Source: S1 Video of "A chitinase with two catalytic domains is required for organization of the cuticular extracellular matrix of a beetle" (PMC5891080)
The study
The authors inject double-stranded RNA into larvae of the red flour beetle, Tribolium castaneum (GA-1 strain), to knock down TcCHT7, a chitinase with two catalytic domains, and examine development, body form, cuticle ultrastructure and adult behaviour.

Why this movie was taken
It is the negative control of a pair of motility recordings; the other shows adults injected with dsRNA for TcCHT7. Here late instar larvae received dsRNA for the Vermilion gene (dsTcVer, 200 ng per insect), and the resulting adults were filmed at 1-2 days old. Single panel, ordinary colour imaging through a Zeiss Stemi 305 stereo microscope with a MediCAM-Z digital camera; no fluorescent marker, so colours are natural. The first and last frames each show one beetle in a round, clear-walled enclosure on a bright background. Playback is 5 times faster than normal speed; the frame interval, total real duration and scale are not given, and no clock is visible in the frames supplied.

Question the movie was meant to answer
How do control-injected young adults move and behave in the enclosure, as a baseline for comparison with the knockdown adults?

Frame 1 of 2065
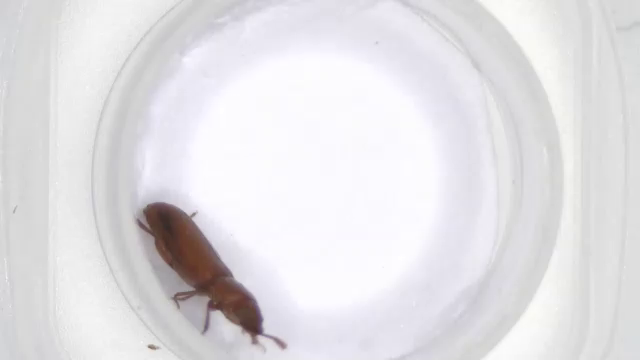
The adult red flour beetle walks by pulling muscles against a jointed external skeleton, so its movement partly tests how well that skeleton was built. In insects generally, epidermal cells lay down chitin fibres in a protein matrix. Tanning stiffens the body wall, leg segments and elytra (the hardened forewings), while the joint membranes stay pliable. Muscles anchored inside the cuticle swing the legs, usually in alternating tripods under the control of the thoracic ganglia, and the antennae supply touch and odour cues.

The study asks what happens when TcCHT7, a chitinase, is missing as this cuticle forms. This animal is the control: its dsRNA targets Vermilion, an enzyme gene in the eye-pigment pathway not expected to affect the skeleton, so it shows movement after injection with TcCHT7 not targeted.

The beetle is rolled against the enclosure wall, with its back tilted toward the open arena, its elytra closed over the abdomen and its body already evenly red-brown, consistent with tanned cuticle at 1-2 days. Its wall-side legs reach to the plastic, only a foot tip shows on the arena side, and a clubbed antenna reaches ahead, a posture suited to bracing and probing. Its place at the edge fits the wall-seeking common in small insects, but one frame cannot establish that preference or whether it is moving or paused.

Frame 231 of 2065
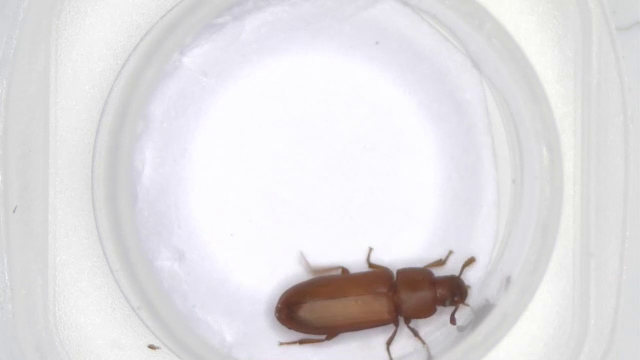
The control beetle is now walking, its legs bearing the body level and carrying it forward along the wall. At first it made little headway: rolled with its back toward the open arena and its wall-side legs reaching toward the plastic, it also pitched up until the trunk looked about a third shorter than when level. This was a brief, partial rear, probably an attempt to climb a surface its tarsal claws could not grip.

It then came down, levelled out and advanced most of a body length, turning steadily to follow the wall's curve. Repeated contact by the antennae and wall-side legs probably guides this turn, with the thoracic ganglia adjusting the stride between the two sides. This strengthens the case for wall-following, though a small round arena also forces such a path.

All six legs now splay clear of the body, and one hind leg is blurred, consistent with mid-swing. The leg segments hold their shape while the joints bend, as expected of working cuticle; these samples are too sparse to show a tripod gait.

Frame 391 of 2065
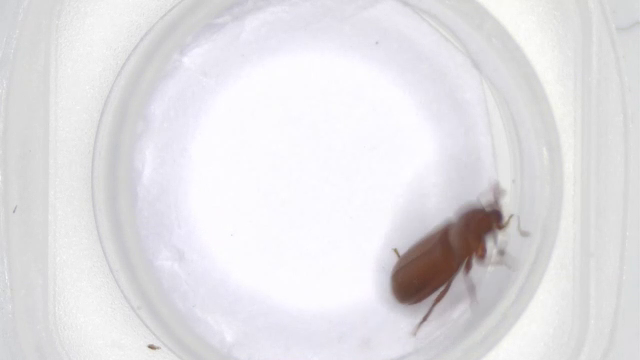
The beetle has stopped following the wall and is rearing up against it, a climbing attempt that strengthens the earlier guess. It first turned into the wall and touched it with its antennae. Its head then stayed near the plastic while its rear end kept closing in, so the body looks about a third shorter from above, as expected if the front end is pitching up. The prothorax also appears tipped relative to the elytra, suggesting flexion at the pliable joint between them.

A hind leg is now stretched out behind, probably as a prop that turns leg extension into upward push, while the forelegs work at the wall. Blur at the head and front legs fits rapid scrabbling, though a raised head would also leave the focal plane. Red flour beetles generally grip smooth plastic poorly, so the lack of clear ascent probably reflects poor traction rather than weakness. The slender legs show no obvious buckling as they brace and reach, as expected of sound control cuticle.

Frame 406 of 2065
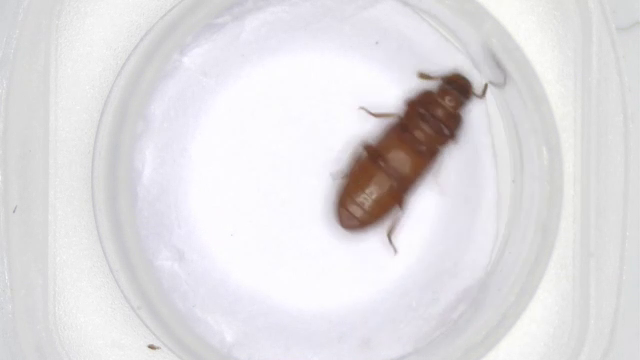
The control beetle has lost its hold on the wall and toppled onto its back, probably because its tarsal claws could not keep a grip on the plastic as its weight tipped outward. First the body regained its full apparent length and rolled, with one flank and an eye turned up and the legs on that side reaching to the wall. It held that pose briefly, then overturned in only a few frames, which fits a fall better than a controlled turn.

Its underside now faces us: the broad plate of the hind thorax, the leg bases and the segmented abdominal plates. These plates remain smooth and evenly tanned, with no obvious dent or collapse. The legs are spread or folded and no longer carry the body. Loss of foot contact normally triggers righting movements in insects, but no recovery is visible yet. A fall on slick plastic is therefore part of the control baseline, and not by itself a sign of defective cuticle.

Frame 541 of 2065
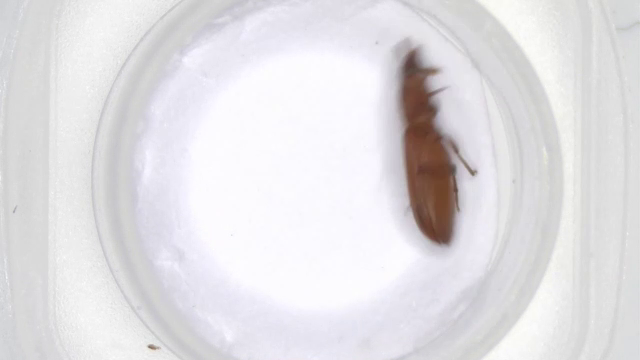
The control beetle is righting itself, and has rolled from its back onto its side after a long spell of leg-flailing. While it lay overturned its trunk barely shifted, but its legs kept changing pose, extending, folding against the body and blurring in mid-swing. Without ground contact, the thoracic ganglia probably drove these searching strokes, which continue until a claw catches something.

The roll itself came late and fast: the body was still belly-up shortly before, and now its axis has swung round, the flank faces us, and the legs project toward the wall side. The sudden change suggests that a leg finally gained purchase on the floor or wall and levered the body over, though the contact is not resolved. The elytra show no obvious opening to help.

The legs bend at their joints and sweep widely without visible buckling, so stiff segments and pliable joints appear to be working together. The beetle is not yet back on its feet.

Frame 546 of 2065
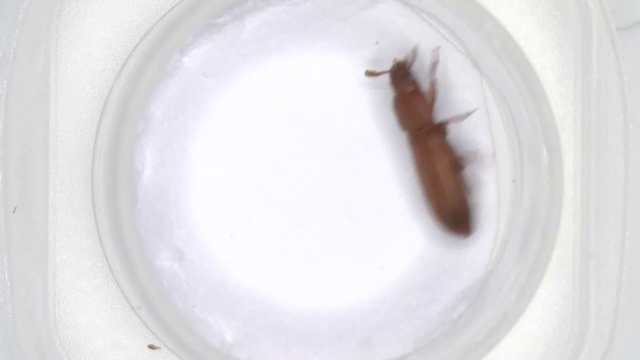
The control beetle has carried its roll further, turning its underside away from us and bringing its back partly into view, though it is still tilted rather than squarely on its feet. The smooth pronotum and the closed elytra now face us where leg bases and flank were visible before, and the visible legs all reach to the wall side. Its rear end has swung toward the wall and its head slightly away, as expected if those legs are pushing or hooking against the plastic to turn the trunk. This supports leg-driven righting, although the foot contacts remain unresolved.

Most of the turn was abrupt, and the beetle then briefly held the new pose. The softened leg tips may therefore be raised out of focus rather than in rapid swing. A clubbed antenna now extends toward the open arena, probably resuming touch and odour sampling. The elytra stay shut, so wing-case opening still appears to play no part.

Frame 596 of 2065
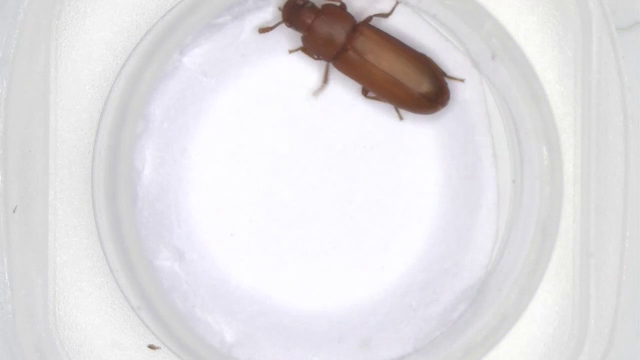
The control beetle has finished righting itself and gone straight back to walking along the wall. The last part of the roll was quick: the pronotum and both elytra soon faced squarely up, with legs spread on both sides as supports. The elytra meet along a straight, closed seam, so the legs and trunk probably did the work without the wing cases.

The beetle first edged forward, then paused with most feet in place and both antennae spread. It then advanced again, roughly half a body length in all, while curving with the wall. A hind foot, and later an arena-side middle foot, blur while other legs stay sharp, consistent with some legs swinging as others bear load. The thoracic ganglia have probably switched from searching strokes to stepping now that the feet report contact.

The elytral seam has since shifted toward the arena side, suggesting that the wall-side legs are again lifting that flank against the plastic. The fall left no evident impairment, a useful baseline for the knockdown adults.

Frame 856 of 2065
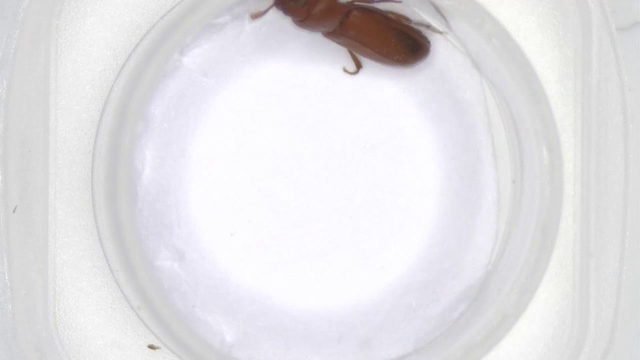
The control beetle has made a second, longer attempt to climb the wall, and this time it came down without landing on its back. It first turned from following the wall to facing it, then pitched up steeply: the elytra looked less than half their former length from above, with their closed seam facing us. It held this stance while its legs repeatedly changed pose, and its rear end barely moved, so the effort probably went into bracing and searching for grip rather than climbing. Holding such a pitch needs sustained leg extension, and the visible legs bore it without obvious buckling.

The descent was comparatively quick. The beetle is now stretched along the wall again, tilted, with an antenna forward and an arena-side foot curled, perhaps unloaded. A slip or a deliberate lowering could both explain this. Returning to the wall so soon after a fall suggests persistent escape or exploratory drive, with no evident fatigue in this control.

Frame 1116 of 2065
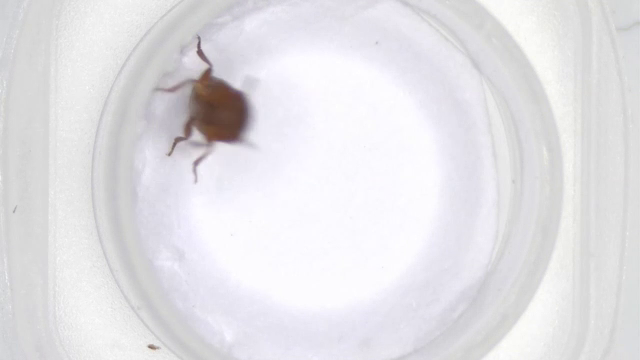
The control beetle is making a third climbing attempt and has pitched up until its trunk is nearly on end. It first finished its descent on its flank, its back toward the arena and the visible legs at the wall, then rolled its back up and walked most of a body length along the wall, antennae leading. It tilted again as the wall-side legs worked against the plastic. Forward progress then gave way to rearing: the pronotum foreshortened first, then the whole body, until the trunk became a short, rounded outline.

This build-up was gradual, unlike the earlier fall, which suggests muscle-driven pitching. The wall-side hind foot held one foothold through most of the rear, and the other hind foot also stayed put once it came into view, so the hind legs probably form a two-legged prop while the front and middle legs search the wall. A planted hind pair also argues against any true ascent.

The trunk has now abruptly tipped away from the wall. The sharp legs spread toward the plastic are probably the hind and middle pairs, nearer the floor; the faint, defocused appendages on the arena side are probably forelegs or antennae on the raised front end. The leg segments stay straight between bent joints in this demanding posture, with no visible buckling. Renewed climbing supports the earlier reading of persistent drive.

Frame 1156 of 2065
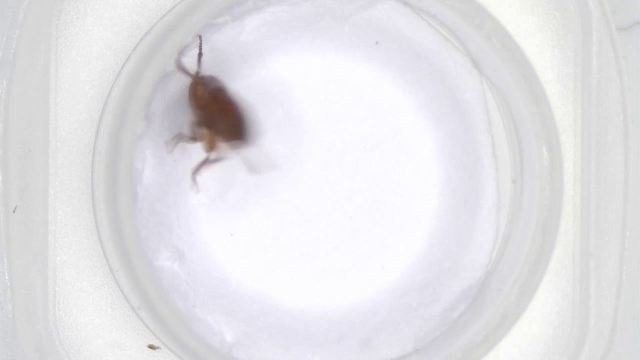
The control beetle has recovered from its outward tip, clung upright against the wall, and then begun to topple away again. Its trunk closed on the plastic early and stayed almost fixed there, belly side to the wall, with the elytra foreshortened behind the front end and a short stretch of seam facing the arena. Meanwhile the front and middle legs kept bending and reaching anew, probably scrabbling for claw holds. Both hind feet stayed on their earlier footholds almost to the end, so the hind legs prop the body from below; with no net gain, traction still looks like the limit rather than muscle power.

The release came late: in the final frame the trunk is longer and its front end leans out over the arena, blurred as expected of a part raised out of focus or moving fast. The wall-side hind foot still holds its place, so the body appears to be pivoting outward over its rear. This fits front feet losing their grip, but lowering under control remains possible.

A faint, pale flap beside the outward-leaning end is most likely a foreleg or antenna blurred by motion and height, since it lies at the front of the body rather than where a hindwing would emerge. The end-on view does not show the elytra well enough to prove they stayed shut.

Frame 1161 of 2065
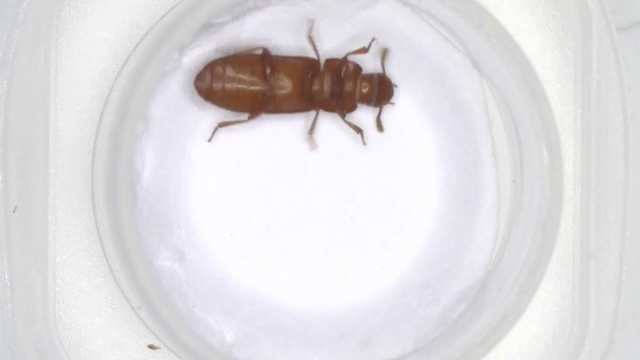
The control beetle has fallen from the wall onto its back a second time, ending its third climb. It went from a tilted, partly upright trunk to a full-length, belly-up body within a few frames, then lay almost still. Its rear lies beside the wall and its head points into the arena, so it tipped backward over its hind feet as the front end lost the wall. Such a quick overturn favours a lost foothold over the controlled lowering left open before, and again points to claws slipping on plastic.

With the underside square to us, the abdominal plates, the hind-thorax plate and the leg bases look intact and evenly tanned. Paler bands at the front-thorax and neck joints are probably flexible membrane exposed as the body extends. A separate pale grey band crosses the head where the compound eyes should lie. Vermilion mutants of this beetle lack retinal pigment (PMC13084372), so the eyes are probably unpigmented because the control dsRNA worked. The legs splay to both sides and the antennae spread. The middle feet are faint, either swinging or raised out of focus, so renewed searching strokes are not yet established.

No hindwing projects beyond the body, which supports reading the earlier pale flap as a leg or antenna rather than wing-case opening.

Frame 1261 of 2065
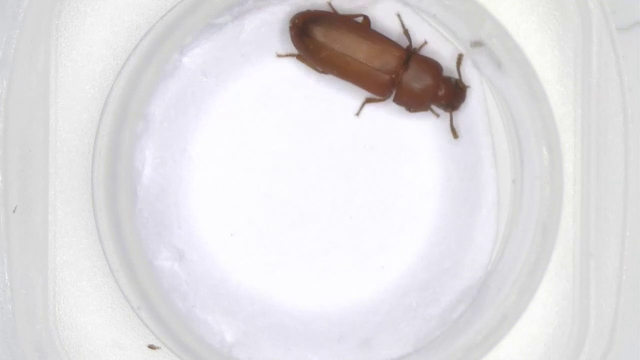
The control beetle has righted itself again, this time apparently by working its legs against the wall. While it lay belly-up, the wall-side hind and middle legs extended to the plastic and kept reaching there, as the arena-side legs swung or folded, so searching strokes had resumed. The rear end was then drawn toward the wall and the head swung away. Only after this slow repositioning did the trunk roll quickly from belly to back, with the visible legs on the wall side. This sequence strengthens the idea that hooked or pushing legs supply the turning force, although claw contact is unresolved. The prothorax also twisted relative to the hind body, so flexion at that pliable joint may help.

The beetle now has legs out on both sides, antennae spread and its head along the wall, still slightly tilted. The elytral seam is closed, with no clear wing-case opening during the roll. Recovery was quicker than after the first fall, perhaps because the wall was within better reach; one comparison cannot show learning.

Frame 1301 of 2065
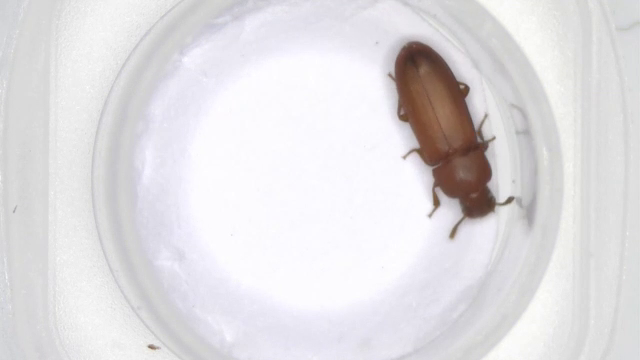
The control beetle has gone straight from righting to walking, covering roughly half a body length along the wall and turning about 45 degrees with its curve. The steps can now be partly read from the arena-side legs. The middle foot stayed at one spot while the trunk moved past it, then was reset farther forward, as expected of a stance followed by a swing. The foreleg blurred while that middle foot was planted, and the hind leg blurred later, so neighbouring legs are moving at different times. This suggests coordinated stepping by the thoracic ganglia, but the wall-side legs are too obscured to establish a tripod gait.

The antennae stay spread, the wall-side one reaching to the plastic, probably supplying touch cues for the turn. The trunk remained tilted for much of the walk, then levelled, with the closed elytral seam nearer the midline. A second fall has left no evident deficit in support or stepping.

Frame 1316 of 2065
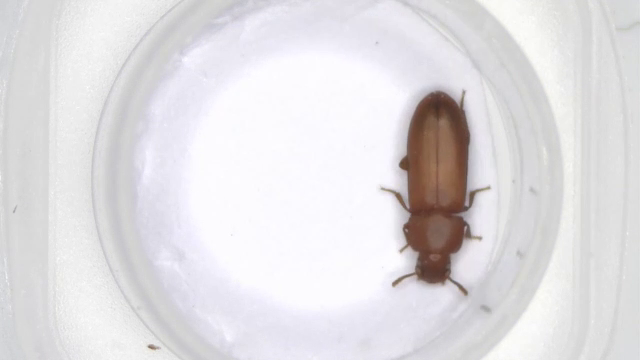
The control beetle is walking level on all six legs, and its stepping now gives the first partial evidence for a tripod gait. A quick advance slowed and then resumed, covering about a third of a body length. As it turned with the wall, the prothorax rotated before the hind body, which then came into line, so flexion at their joint probably helps steer.

While the arena-side middle foot and the wall-side fore and hind feet stayed fixed, the arena-side foreleg and wall-side middle leg reached forward together. Those three fixed feet form one classic insect support tripod, as expected if the thoracic ganglia alternate stance and swing. The match is incomplete: the arena-side hind foot also stayed fixed at first, and the arena-side middle foot later swung without its wall-side partners visibly shifting.

The central, closed elytral seam shows that the earlier tilt has gone. Stiff leg segments and pliable joints again appear to support walking normally.

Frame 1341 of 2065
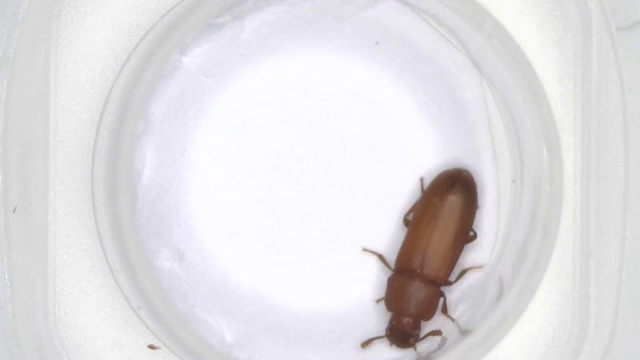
The control beetle keeps walking along the wall, and its middle legs now show the clearest left-right alternation so far. It advanced and turned quickly, paused with its trunk still while the arena-side antenna swept, then moved off again, covering a little over a third of a body length and turning about 20 degrees overall.

The arena-side middle foot stayed planted while the wall-side one moved to a new foothold ahead. The wall-side foot then held while its partner swung, seen as blur, and landed forward; afterwards the wall-side foot moved ahead again. The arena-side forefoot also held during its middle neighbour's swing. This strengthens the case for thoracic circuits driving a tripod-like gait, although the hind legs remain too obscured to confirm it.

The wall-side antenna is now bent back beside the plastic, probably by contact, supporting touch-guided steering. Both middle legs could thus bear load and reset in turn without visible buckling.

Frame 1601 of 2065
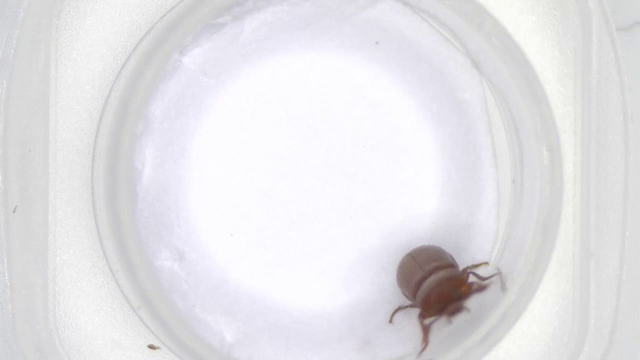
The control beetle has turned from following the wall to a fourth climbing attempt, and its front end led the way. The prothorax and head first tipped and twisted toward the plastic while the elytra still looked long, so flexion at the pliable joint behind the prothorax probably let the forelegs reach the wall before the trunk was lifted. The hind body then swung into line and its rear drew toward the wall. The elytra progressively foreshortened to a short, rounded outline.

During the lift, legs stretched out on both sides, probably bracing the trunk as muscles extended them, while the front legs shifted position against the wall. Once raised, the beetle swung its front end along the wall to one side, swept it across to the other and began to return. The floor-side hind foot held one spot throughout these swings, so it probably served as a pivot while the forelegs sampled new plastic.

The blurred head and forelegs now fit scrabbling or a raised, out-of-focus front end. The closed elytral seam stays visible, without clear wing-case opening. Two falls have not stopped this control from climbing, and its legs still brace without visible buckling, though foot grip and any true ascent remain unresolved.

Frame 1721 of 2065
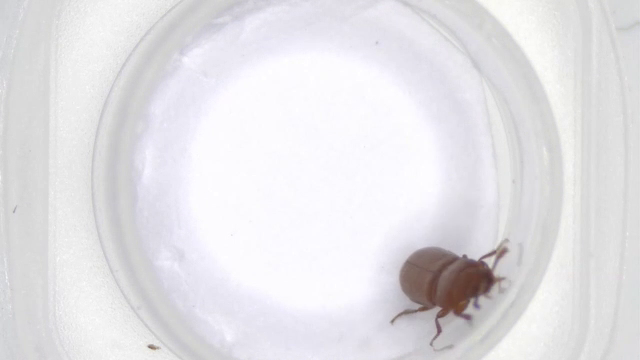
The control beetle has kept up its fourth climbing attempt, still swinging its front end from side to side along the wall rather than gaining height. The head and prothorax first turned one way, then swept back the other way and stayed there for about half the interval while the forelegs and middle legs kept changing pose. They have since returned to the first side, a swing of more than 100 degrees between extremes. The rear stayed in nearly the same place and the floor-side hind foot kept the same foothold throughout, so the hind legs probably anchor a pivot while the front legs test new stretches of plastic for grip.

The elytra remain foreshortened, consistent with a pitched-up trunk, and their seam stays closed. One hind leg is stretched out on the floor side, probably bracing, without visible buckling. The beetle has not fallen this time, perhaps because its front end is less steeply raised than in the third climb. Searching continues without visible fatigue, but also without clear ascent, so poor traction still seems the likely limit.

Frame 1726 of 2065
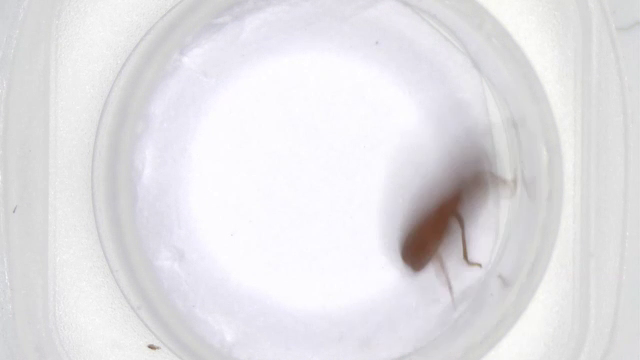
The control beetle has abruptly given up its sideways search and swung its trunk into a long, tilted pose, probably because its front footholds failed or it pushed off sharply. Within about three frames the short, rounded body became a narrow, full-length outline lying along the wall, and it then held still. So fast a change fits a slip and roll better than gradual, muscle-paced pitching.

The visible legs all reach to the wall side, so the beetle has probably rolled onto a flank with its back toward the arena. The presumed front end is strongly blurred while one leg and the probable rear stay sharp. This suggests a raised front out of focus, perhaps still hooked to the plastic by the faint leg there, rather than motion alone. The fourth climb's apparent stability was therefore temporary.

The beetle is not clearly on its back, and the blurred arena-side edge cannot show whether the elytra opened. The sharp leg bends at its joints without visible buckling.

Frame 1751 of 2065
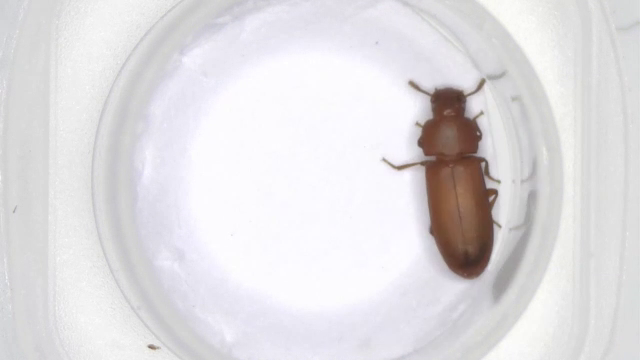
The control beetle has dropped from its fourth climb onto its flank and righted itself, without going fully onto its back in the views available. Its blurred front end came down first and the whole body was soon sharp along the wall, which supports the earlier reading of a raised, out-of-focus front.

While it lay on its side, the wall-side legs kept reaching and swinging against the plastic. They probably checked the roll and then pushed the trunk upright. The prothorax turned back-up first, as an arena-side leg stretched out and a hind leg extended to the wall. The hind body then followed, so flexion behind the prothorax probably helps lead righting, as it does steering. Recovery was much faster than after either full overturn, likely because less rotation was needed and the wall stayed within reach.

The beetle now stands nearly level, antennae spread. Its closed elytral seam and sharp outline show no sign of wing-case opening, and its legs show no visible buckling.

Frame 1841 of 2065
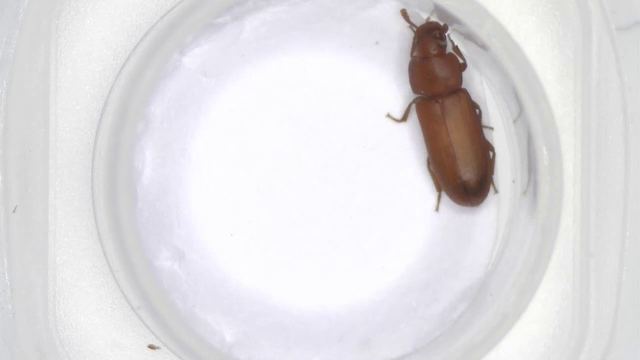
The control beetle has walked on after righting itself, broken off for a spell of head and antenna work, then resumed, covering about a third of a body length in all. It advanced fairly steadily at first, backed up slightly, crept while its head twisted toward the wall, and finally moved off while turning with the curve.

During the slow phase the wall-side antenna bent back toward the head and the foreleg on that side lifted close to it. This could be touch-probing of the plastic or antennal grooming, which insects generally do by drawing the antenna through a foreleg; the contact is too small to resolve.

The arena-side middle foot stayed planted as the trunk backed up, crept and then passed it, the leg going from nearly straight to bent. This is a clear stance phase, showing a leg that can bear load without visible buckling. The closed elytral seam has shifted toward the arena side, indicating mild renewed tilt, but no new climb yet. The latest fall left no evident deficit.

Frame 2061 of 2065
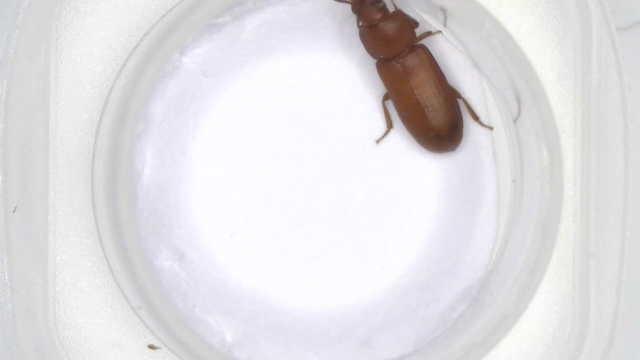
The control beetle has made a fifth climbing attempt and come down on its feet, with no overturn in the views available. It walked forward briefly as its prothorax twisted toward the wall and the wall-side legs reached onto the plastic. Its hind body then tipped up, shortening the elytra from above, and the rear held almost still while the forelegs kept searching. This front-led sequence matches the fourth climb, again without clear ascent.

The trunk has since returned to full length and turned back along the wall. Through most of the rear and the descent, the wall-side hind foot stayed planted at one spot while the arena-side foot was reset late. A held foothold favours controlled lowering over a slip, probably with leg muscles and thoracic reflexes checking the weight.

The closed elytra and unbuckled legs complete the baseline near the movie's end: this control walks, climbs, falls, rights itself and tries again, with no evident fatigue.

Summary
The beetle's leg muscles pull on a jointed skeleton of stiff, tanned plates and tubes linked by pliable membrane. The thoracic ganglia probably time the strokes, using touch from antennae and feet. Real times are unknown, so I give frame numbers, and I number only the climbs that follow the brief rear at the start.

The beetle began rolled against the wall, partly reared (1-81) and was walking along the wall by 231. It reared against the wall (391) and fell onto its back (406). Its legs flailed until it rolled over (541-546), and it was walking again by 596. A second climb ended without a full overturn, partly on its flank (856-881). In a third, the hind feet held fixed spots until the front end tipped outward and it fell on its back (1116-1161); it had righted by 1261. Walking then gave partial evidence of tripod-like stepping (1301-1341). A fourth climb, with wide side-to-side searching over a planted hind foot (1537-1721), ended in a tumble onto its flank (1726), with quick recovery by 1751. After more walking (1841), a fifth climb ended on its feet (by 2061).

It gained no clear height, probably for lack of grip: a pitfall trap for this species relies on a smooth plastic wall to keep beetles in (PMC7692291). Its legs bore load without visible buckling.

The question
This control adult walks readily along the wall, steers with its curve, repeatedly tries to climb, and rights itself after falling. The movie answers the question clearly for this animal, but only partly for control adults in general. Walking shows at 231, 596 and 1301-1341; climbing at 391, 856, 1116 and 1601; overturns at 406 and 1161; recovery at 541-596, 1261 and 1751. It spent only about a tenth of the movie belly-up.

In the companion recording, one TcCHT7 knockdown adult lay belly-up in nearly all sampled views. It was off its back and moving along the wall for about an eighth of that movie, then overturned again, and its hindwings stuck out behind its elytra. The contrast is therefore in recovering and staying upright; falling alone should not be scored as a defect.

One beetle per treatment gives no range of normal behaviour, and speed cannot be calibrated. The small arena favours wall-following, and the full gait is unresolved. The movies alone cannot say whether the legs, the body wall or the misfitting wings keep the knockdown beetle down.

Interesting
1. The prothorax often turned first in steering, climbing and righting (1316, 1601, 1751). The pliable joint behind it may direct the trunk. I am moderately sure. Test: track both body parts at high speed, then restrict the joint with a small glue bridge, with sham-glued controls.

2. Righting came with legs reaching the wall and no clear wing-case opening (546, 1261), and was quickest from the flank (1751). Wall contact may supply the turning force. I am moderately sure about the legs, less so about the wall. Test: time righting on rough and smooth floors, near and far from walls, with elytra sealed or free.

3. The underside views (413, 1161-1177) show a pale grey band where the eyes should be, while the knockdown beetle's head has dark patches there. Vermilion mutants of this species lack retinal pigment (PMC13084372), so this is probably a visible sign that the control RNAi worked; it may also alter vision. I am fairly sure of the eye difference, unsure of any effect on behaviour. Test: photograph eyes beside uninjected GA-1 adults, measure Vermilion transcript, and compare climbing in light and darkness, adding a control dsRNA without a beetle target.

